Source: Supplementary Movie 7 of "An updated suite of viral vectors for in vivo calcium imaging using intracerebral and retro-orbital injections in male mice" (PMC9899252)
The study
The authors deliver genetically encoded calcium sensors to the mouse brain with PHP.eB AAVs, injected either into the blood (retro-orbital) or directly into cortex (intracerebral), and compare sensor variants, including ones tagged to target the cell soma, by imaging through a cranial window.

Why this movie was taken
It is an example recording of RiboL1-jGCaMP8s in primary visual cortex (V1) neurons after intracerebral injection. The sensor (shown in grey, brighter when calcium rises) is driven by a synapsin promoter and fused to a ribosomal protein (RPL10a) tag through a modified linker. In vivo two-photon imaging at 920 nm in awake, head-fixed mice on a running wheel; single panel. Images were acquired at 30.9 Hz and the video is averaged across 20 frames; whether as a running or a binned average is not stated, so the time per movie frame is unsure. Week after injection, depth, field size and whether visual stimuli were shown are not given for this movie.

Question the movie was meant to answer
Where in the tissue is the sensor signal seen with this construct, how many cells can be made out, and does their brightness change over time?

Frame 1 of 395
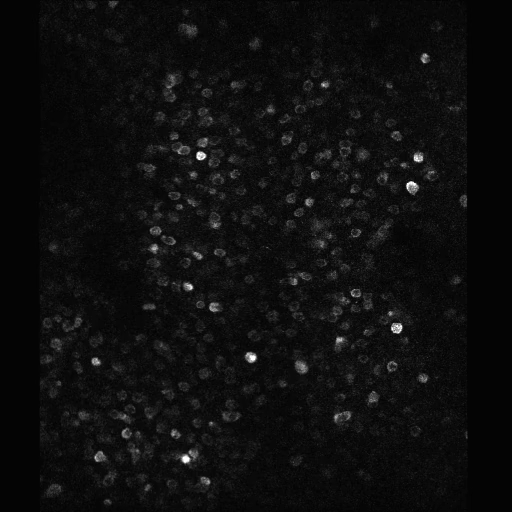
These are neurons in the primary visual cortex of an awake mouse, each carrying a calcium sensor tethered to its own ribosomes. When a neuron spikes, voltage-gated channels admit calcium, which binds the calmodulin part of jGCaMP8s and brightens its GFP; pumps and buffers then clear the calcium and the signal falls. The synapsin promoter restricts expression to neurons, and the RPL10a tag should hold the sensor where ribosomes concentrate, in the soma and nearest dendrites. The recording probes whether this leaves individual cells separable and still able to report activity.

Here the sensor sits mainly in cell bodies: roughly 250 to 300 can be made out, depending on how faint a ring is counted, many as dim rings of cytoplasm around a dark nucleus. The neuropil between them is nearly black, with few visible processes. The dark nucleus alone does not prove tethering, because untagged jGCaMP8 is also nuclear-excluded (PMC10060165); the missing neuropil is the better sign. About a dozen somata are much brighter, several of them filled across the nucleus. They may be firing, or simply express more sensor, perhaps with some inside the nucleus; one frame cannot separate these. Labelled cells thin out toward the margins and in a dark zone on one side, probably because of uneven viral spread or overlying vessels.

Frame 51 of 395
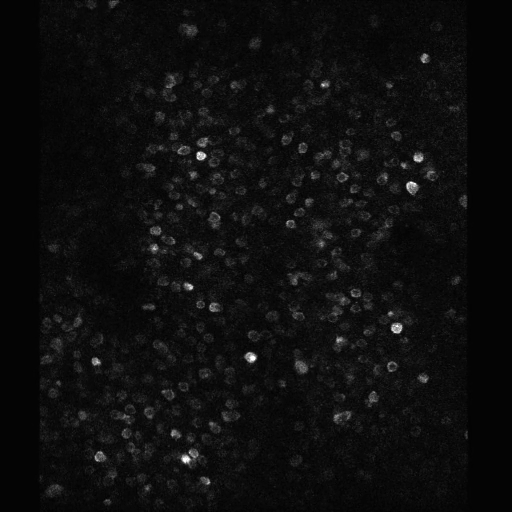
Individual neurons are now raising and lowering their calcium, so the soma-tethered sensor still reports activity. One centrally placed soma roughly doubles from frame 28 to a peak near 37 and has lost the rise by 46. A ring-shaped neighbour toward the lower right peaks at about the same time, near 38. A soma in the lower left, one in the upper centre and a bright one left of centre also peak between about 31 and 38, so this is a loosely shared episode across separated cells rather than fully independent schedules. Another central cell instead brightens alone by frame 51. Such changes probably reflect brief bouts of spiking, and most cells change little, which argues against a large focus drift. The ring cell keeps its dark nucleus at its peak, as expected if calcium rises in sensor-bearing cytoplasm.

Most of the brightest somata vary by only 10–20%, favouring high sensor content or chronically raised calcium over brief firing. Neuropil stays dark even as cells brighten. Neighbouring movie frames share noise over about six frames, as a running average would leave, so spike rates and true decay speed cannot be read.

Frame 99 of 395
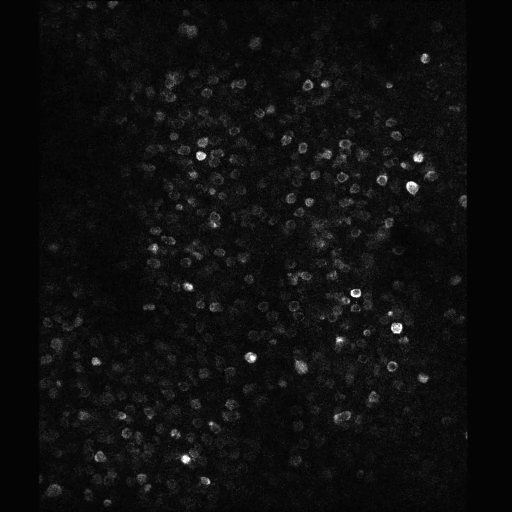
One neuron in the right-central part of the field is now building a sustained calcium rise, probably through repeated spiking that admits calcium faster than it is cleared. Its cytoplasmic ring is modest through about frame 75, brightens by 83 and from 91, and is strongest at 99, about two and a half times its earlier level, while the ring cell just beneath it stays dim. Its nucleus stays dark. The central cell that was bright at frame 51 had already faded by 59, consistent with a brief bout ending.

Between frames 91 and 99 a much wider change joins it: about a fifth of the cells gain a quarter or more, including a ring near the top and others toward the upper right, and even the very bright somata rise by about 30% from their low near 79. Other cells lose signal at the same time, mainly on the left; a bright soma left of centre falls by nearly half. Shared gains on one side with losses on the other suggest that the brain tilted or shifted slightly in depth, perhaps as the mouse moved. A shared rise in activity could also contribute. The ring neuron's rise began earlier, so it is the safest to read as firing.

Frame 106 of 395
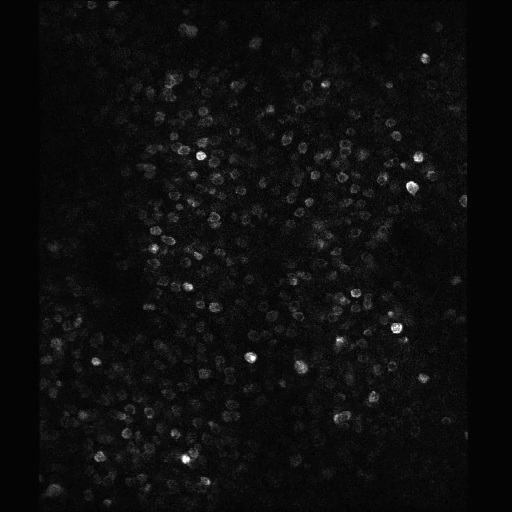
The right-central ring neuron is now losing its somatic calcium signal, as expected if its spiking slows and pumps and buffers outpace entry. Its cytoplasm peaks at about frame 100 and has lost roughly two thirds of its rise by 106, though it still stands above its neighbours with a dark nucleus. Several other ring cells that had brightened with it, one near the top, one toward the lower right and one beside the dark zone, dim over the same frames while keeping an outline, so falling calcium probably contributes there too.

The wider change seen just before is also reversing: some very bright somata ease back after peaking at 102–103, and the cells on the left that had just dimmed, including the bright soma left of centre, begin to recover from about 100–103. One set falling as the other returns is what a small depth shift would produce as the tissue settles back, and such a shift could itself dim a ring. The fade therefore cannot be read as pure calcium clearance, and its smoothness partly reflects averaging. Neuropil stays dark.

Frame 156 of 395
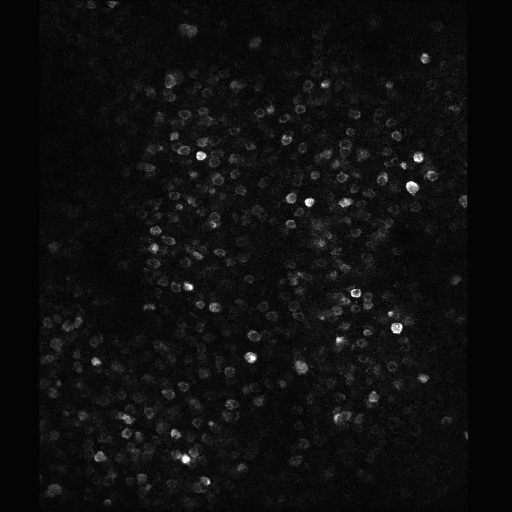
A small group of neighbouring neurons in the upper right-central field now raises calcium almost together, probably through near-coincident spiking. Three or four somata that were present but dim at frame 148 climb steeply from about 152 and are clearly brighter by 156. The strongest had a smaller rise near 135 and had dimmed again by 144–148. Because these cells already had outlines in the same places, and those that brighten most do so two-fold or more, calcium entry explains their jump better than a depth shift.

They are not alone. The ring neuron followed earlier, which faded to about 125–131, recovered by 139 and dipped by 148, is bright again at 156, and two somata at the lower left rise in step. About a fifth of all cells gain a quarter or more, and the very bright somata rise by roughly a quarter. Shared input, such as a visual or running-related signal, could recruit cells this widely, but neither was recorded here, and fainter rings still swap in and out, so slight axial movement probably contributes to the field-wide part. The ring neuron's nucleus stays dark, while the strongest new responder looks filled. Neuropil stays dark.

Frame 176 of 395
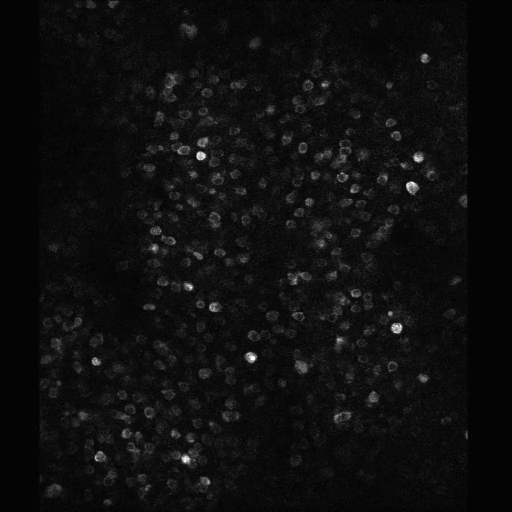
The neighbouring neurons that rose together are now clearing their calcium together, probably because their shared bout of spiking has ended and pumps and buffers outpace entry. All are dimmer by frame 159, have lost most of their signal by 163 and stay low through 176. Their outlines persist in place, so falling calcium explains the drop well. The rest of the field falls with them: about a fifth of all cells dim by 20% or more by 163–165 while hardly any brighten, and the very bright somata ease back to their earlier level.

The right-central ring neuron then rebounds at 166–169 while the group stays quiet, and fades again by 173–176. It does not do so alone: two cells in the upper centre dip near 163, return at 168–169 and fade with it, even though they lie far apart. Separate cells can thus join one bout and skip the next, as expected if only part of the population shares a given input. Around 173–176 other rings brighten as these fade, possibly with renewed axial movement. Neuropil stays dark.

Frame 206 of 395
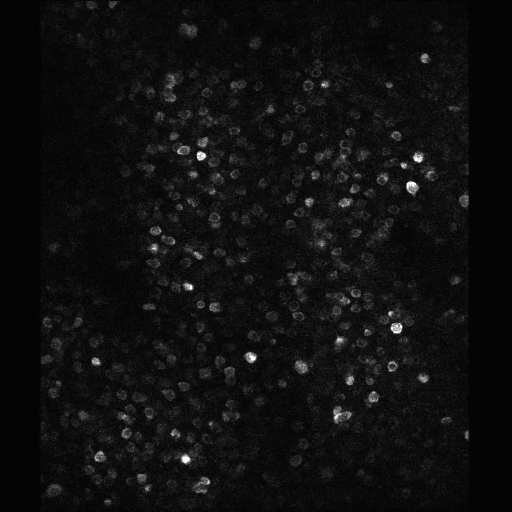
Many neurons are now brightening together, beginning a field-wide rise. From a low near frame 195 about a quarter of the cells gain a quarter or more by 206, mostly on the right half of the field, while almost none dim. The very bright somata join in and are together over 40% above that low by 206. In the lower right one ring cell climbs from about 199 with its nucleus still dark, another soma that had no clear outline more than doubles, and the elongated pair doubles and fills in.

Farther up, three close neighbours rise as one: a ring, a filled spot above it and a more filled soma below all dim by 191, jump at 197–200, hold to 201 and fade by 206, as a fourth cell below them keeps brightening. Their matching course fits a shared bout of spiking, with calcium entering and then clearing. The wider rise could likewise be a shared change of brain state, such as running, since V1 responses are larger in running mice (PMC7318612). But newly visible outlines and filling shapes also fit tissue moving through the focal plane, and running was not recorded. Neuropil stays dark.

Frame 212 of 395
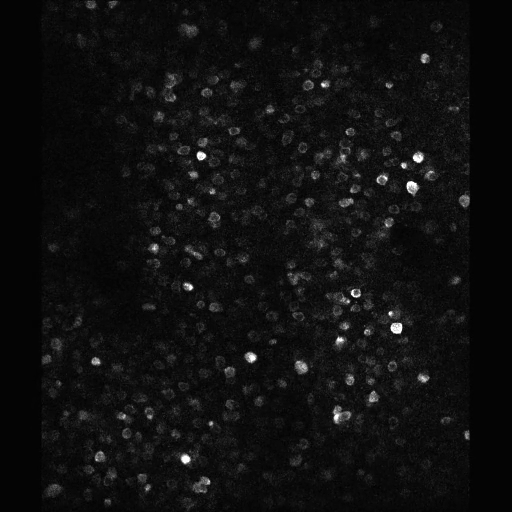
The field-wide change is deepening, and the right-central ring neuron is probably in another bout of spiking within it. Its cytoplasmic signal doubles, climbing from frame 208 through 212 without a pause, while its nucleus remains dark and the ring just beneath stays dim. The very bright somata on the right gain another 20–30% over these few frames, the lower-right pair peaks at about 208–210 and stays bright, and a soma beside the dark zone doubles. Compared with the low near 195, about half the cells on the right are now brighter by a quarter or more.

The left side does the opposite. Several rings there, and the bright soma left of centre, lose between a fifth and two fifths of their signal from 206 to 212, and about a fifth of left-side cells are now dimmer than before the rise. A ring in the lower-right cluster also eases down after 208. Opposite changes on the two sides are not what a uniform rise in spiking would give, and fit a tilt or depth shift of the tissue, so the bright somata's gain cannot be taken as calcium alone. The ring neuron's two-fold rise with a dim neighbour is better explained by firing. Neuropil stays dark.

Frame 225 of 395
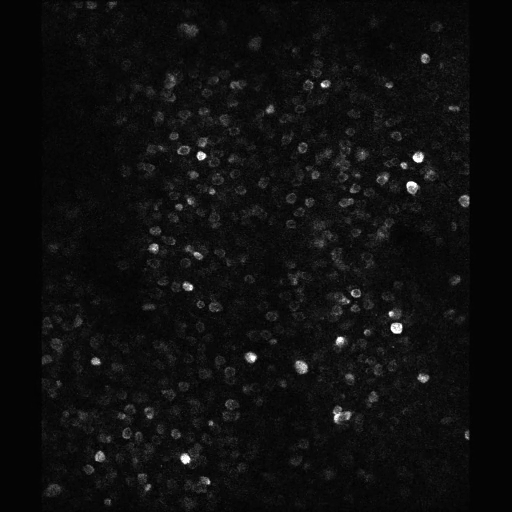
The right-central ring neuron is probably coming out of its latest bout, with calcium clearance overtaking entry. Its cytoplasmic signal climbs to a peak at frame 219, then falls by nearly half by 225, while its nucleus stays darker and its outline stays in place. The bout lasted about 15 movie frames, far longer than the averaging, so it more likely reflects repeated spiking than a single spike. Several lower-right somata and the soma beside the dark zone also dim, and across the field about a fifth of the cells lose 20% or more.

The very bright somata do not follow. They hold a plateau roughly 50% above their earlier level through 225, as does the lower-right pair, which looks fuller than it did at rest. The bright soma left of centre stays well below its earlier level. Two time courses therefore overlap: short bouts in individual rings, best read as spiking, and a longer state that holds some cells up and others down. The persistence of that state, with cells held down as well as up and shapes held changed, fits tissue resting at a slightly different depth, though lasting arousal could also raise calcium. Neuropil stays dark.

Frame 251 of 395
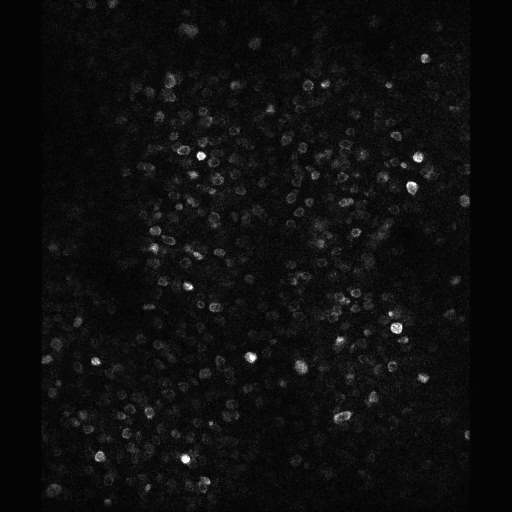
Neurons around the right-central ring cell now have a short bout of raised calcium, probably from overlapping spiking, just before the field-wide rise subsides. The ring just beneath it, quiet through its neighbour's earlier bouts, more than doubles between frames 231 and 238. A ring to its lower left, a small soma beside the very bright cell nearby and the soma beside the dark zone crest at 236–239 too, and all weaken by 251. The followed ring neuron only fades, so its calcium does not mirror its neighbours'. Nuclei in the rings stay dark.

The very bright somata also crest again at about 237, roughly 50% above their early level, then fall by about a fifth by 251, and nearly a quarter of all cells dim by 20% or more over the same frames. In the lower-right cluster, the filled pair becomes a single elongated outline with a darker centre from about 242, the form it had at rest, so the added filling probably came from a neighbour or another level of the cell entering the plane. The bright soma left of centre begins to recover. Together these fit tissue returning toward its earlier depth, with any shared activity ending at the same time. Neuropil stays dark.

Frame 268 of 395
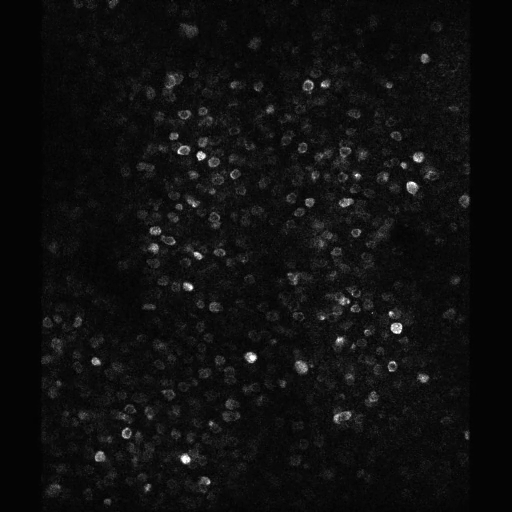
Individual neurons in the upper-central field are now passing through staggered bouts of raised calcium. One ring cell with no clear outline at 251 appears by 254, is strongest around 257–259 and fades by 264. As it declines, a separate soma farther right rises and peaks near 264–266, and the close pair beside it climbs through 268. This sequence fits neurons spiking at different times, and nuclei stay dark in the brightening rings, though a depth shift could contribute to the first cell's appearance.

Meanwhile cells on the left that had been held down, including the bright soma left of centre and rings around the very bright upper-left soma, regain signal up to about 264–266, while one of the brightest right-side somata sinks to its lowest level of the interval. This continues the return toward the earlier focal depth. At 266–268 the direction flips: the ring near the top doubles, a ring at the lower right and a soma in the right-central group jump with it, and the bright soma left of centre drops by a quarter. A new shared change is starting, again with gains and losses together. Neuropil stays largely dark.

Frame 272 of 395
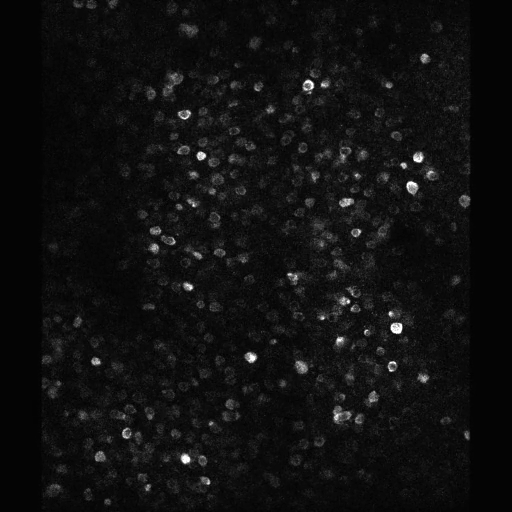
A second field-wide change is now sweeping through the neurons. Between about frames 266 and 272 roughly a quarter of the cells gain a quarter or more, a third on the right and hardly any losses there. The very bright right-side somata rise steeply, and somata appear beside the elongated lower-right cell as they did in the earlier episode. Within it, the ring near the top climbs almost two-fold to its strongest level and a ring on the upper left does the same, both in place and with dark nuclei at first, so calcium entry into sensor-bearing cytoplasm probably adds to their rise.

The left side again moves the other way. The ring just below the upper-left riser loses nearly half its signal, as do another ring farther right and several rings nearby, all gradually from 268 to 272, and the bright soma left of centre falls by a third, while the filled very bright soma among them barely changes. The same cells being lost as others are gained fits the tissue returning to the displaced depth. A shared burst of activity, perhaps tied to running, could occur at the same time, and the movie cannot separate the two in most cells. Neuropil stays dark.

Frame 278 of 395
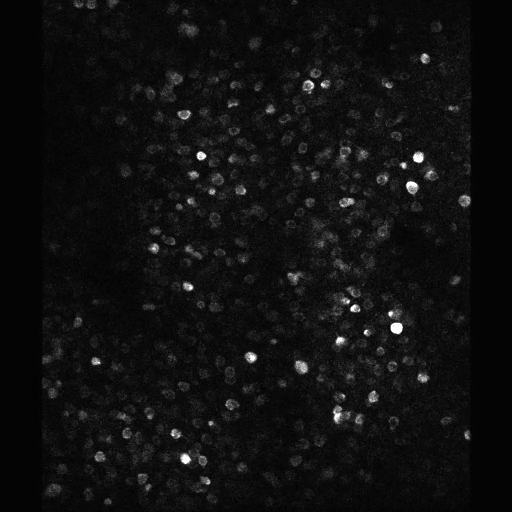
A small neuron in the right-central group, near the very bright soma, is probably in a fresh bout of spiking: its already visible ring begins to brighten by about frame 273–274, has doubled by 278 and now looks filled. The soma just above it loses signal more mildly over the same frames. A soma at the lower left also more than doubles. Farther up, a ring cell near the dark zone fades smoothly from 274 to a faint outline in the same place, and a ring at the lower right fades alongside it, as expected if clearance overtakes calcium entry after their bout. The two rings that had been climbing, near the top and on the upper left, now level off and begin to dim.

Under these separate courses the shared displacement is still growing. The very bright somata on the right reach about 60% above their early level, the lower-right pair takes the same filled form as in the earlier episode, and several left-side rings go on fading. Reuse of the same set of gains and losses favours a repeated shift of the tissue, so cells with steep changes against this trend are the better evidence for spiking. Neuropil stays dark.

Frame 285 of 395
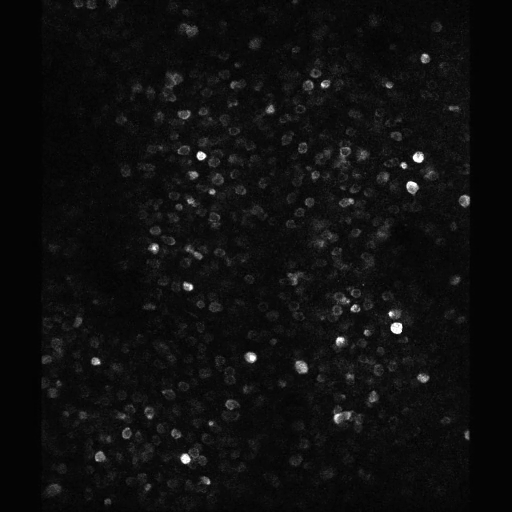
Calcium is probably clearing in several of the recently active neurons as their spiking slows. The ring near the top keeps losing signal steadily, to about half its level at 278 by frame 285, while the compact soma beside it remains bright. The upper-left ring dims more mildly, a ring-like cell below and to its right halves, and the close pair and the small right-central ring fall over the same frames. Each keeps its outline in place, so falling calcium explains these declines well.

The shared displacement crests and starts to give way. The very bright right-side somata peak at about 280–281, over 60% above their early level, and have only begun to decline by 285, and the bright soma left of centre is at its dimmest near 282–283. That these stay high or low while the rings fade shows again that ring bouts and the shared change have different time courses. In the lower-right cluster one small soma halves as the far end of the elongated cell brightens, supporting the earlier view that such neighbours had moved into the plane. Neuropil stays dark.

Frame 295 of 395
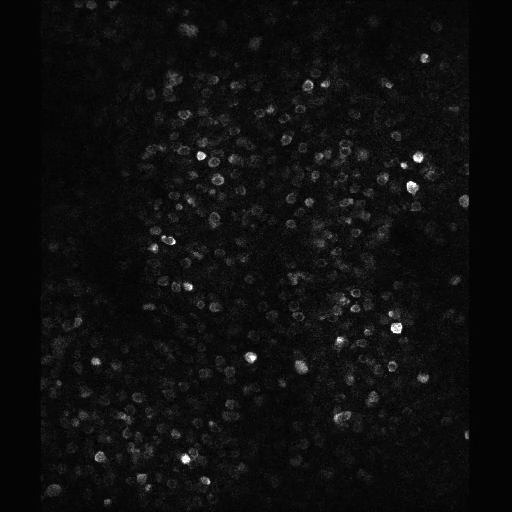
The second field-wide change ends, and a few neurons then start new bouts. From frame 285 to 291 the very bright right-side somata lose about a fifth of their signal, the lower-right pair dims, and about a sixth of all cells fall by 20% or more while few rise. Calcium clearance and tissue returning toward its earlier depth could both contribute, and several rings at the lower left change sharpness meanwhile.

A ring-shaped neuron on the left is then probably entering a strong bout of spiking. Its faint outline is already present at 285, barely brightens to 291, and then nearly doubles by 295, with the nucleus still dark, so calcium entry into its cytoplasm explains the rise well. A small bright spot at one end rises in step with it and may be the base of a process or a neighbouring cell. The filled soma just below loses signal gradually. The ring near the top recovers over the same frames, 291–295, as its compact neighbour dims, and a faint ring at the lower right returns too, so the renewed activity is partly shared. A ring below the very bright upper-left soma strengthens mainly from 293 to 295. Neuropil stays dark.

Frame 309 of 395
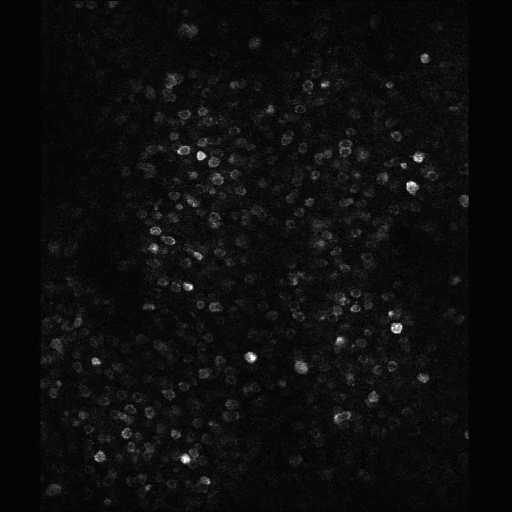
Neurons around the very bright upper-left soma are passing through overlapping but offset bouts of raised calcium, probably as their spiking starts and stops at different times. The two rings just below it strengthen together, peak near frame 300 and then decline together, having lost most of the rise by 304–307. Their matched course fits a shared bout. Meanwhile the ring on the soma's other side, only faint at 295–298, brightens from about 300 and keeps rising to 309. Its outline and dark nucleus persist, so calcium entry may explain its rise.

The left ring's strong bout ends: its signal peaks near 297 and falls by almost half by 309, and the spot at its end fades with it. A ring just above it, and an elongated soma nearby, brighten by 309. The ring near the top also dims again to half. The very bright right-side somata fall back to their early level at the same time.

The left cells now returning had dimmed earlier as the right side brightened, so recovery of the original depth may account for part of their gain. The very bright upper-left soma dims only slightly, and neuropil stays dark.

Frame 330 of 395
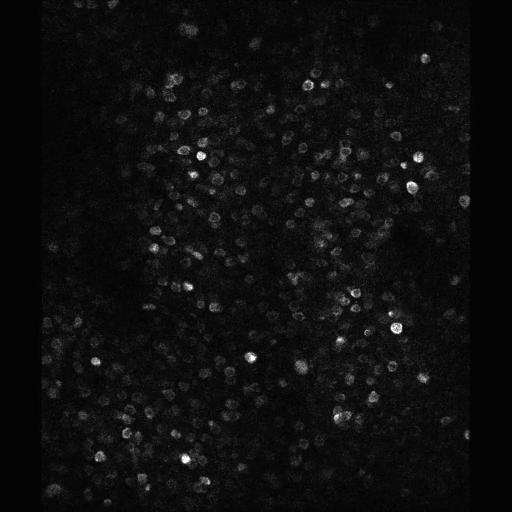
Two upper-field neurons are probably entering new bouts of spiking, at different times. The ring near the top, which had dimmed by 309, brightens from frame 313 and is strong by 316, loses about two thirds of that rise by 325, and is strong again at 330. Two separate bouts fit this better than one sustained one. Its outline and dark nucleus persist, so renewed calcium entry into its cytoplasm explains both. A compact soma just below the very bright upper-left cell climbs slowly through 323, then steeply to become one of the brighter cells nearby by 330. The ring on that bright cell's other side dips around 316–319, recovers by 325 and weakens again.

From about 325 many cells begin to rise together. A right-central ring doubles by 330 and the ring just beneath it follows more weakly. The very bright right-side somata and the elongated lower-right cell brighten as well, and on the right almost no cell dims. This resembles the start of the earlier field-wide changes, so a shared input or a small depth shift probably underlies part of these late rises. Neuropil stays dark.

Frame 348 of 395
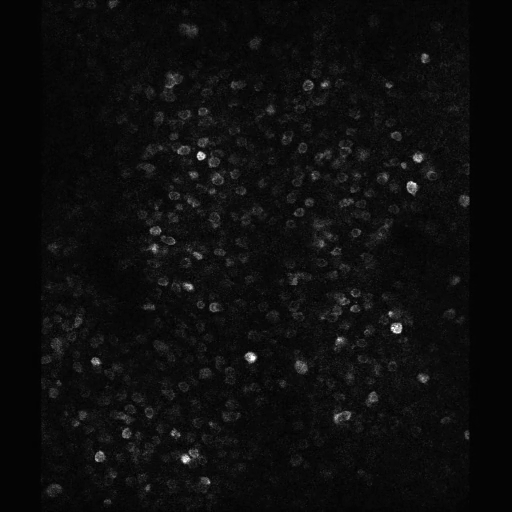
A third, smaller field-wide rise crests and ends in this interval. The very bright right-side somata peak at about frames 334–336, roughly a quarter above their early level, and are back to it by 348, when nearly a quarter of all cells have lost 20% or more. Individual neurons end their bouts within it, probably as calcium clearance overtakes entry. The right-central ring that had just strengthened fades gradually from 330 and has lost most of its rise by 339. The ring just beneath it peaks later, at 336, and weakens by 342–348. Both keep their outlines and dark nuclei, and their offset timing fits separate spiking better than a shared depth shift. The ring near the top peaks at 334–336 and falls to half by 348, and the compact soma below the very bright upper-left cell does likewise.

A very bright lower-left soma dims by about a quarter after 340, in step with the bright somata elsewhere. A ring beside it doubles by 342 and keeps most of that rise, while a second ring on its other side peaks near 338 and disappears, so its neighbours are active or sectioned differently. Neuropil stays dark.

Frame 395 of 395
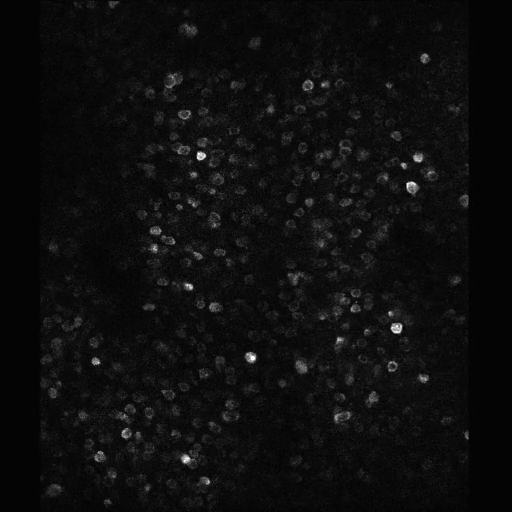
Individual neurons are still starting and ending separate bouts of raised calcium as the recording closes, probably as their spiking waxes and wanes, but the field as a whole is quieter. The ring near the top nearly doubles by frame 356, returns to its starting level by 364, then recovers only partly, to a moderate level from about 384 on, while its compact neighbour changes little. A ring beside the dark zone rises and falls in step with it, doubling by 356 and fading by 364. Two distant cells with the same brief course fit a shared bout of spiking. Two other rings, one on the upper left and one below the very bright right-central soma, roughly double after 390. Both had outlines before and keep dark nuclei, so calcium entry into their cytoplasm explains the rise well.

The very bright somata stay near or slightly below their early level, with no further field-wide rise, and the lower-left one does not regain its earlier brightness. Its neighbouring ring fades. Neuropil stays dark: the ribosome-tethered sensor keeps many somata separable and reports changes in individual cells, though not spike rates.

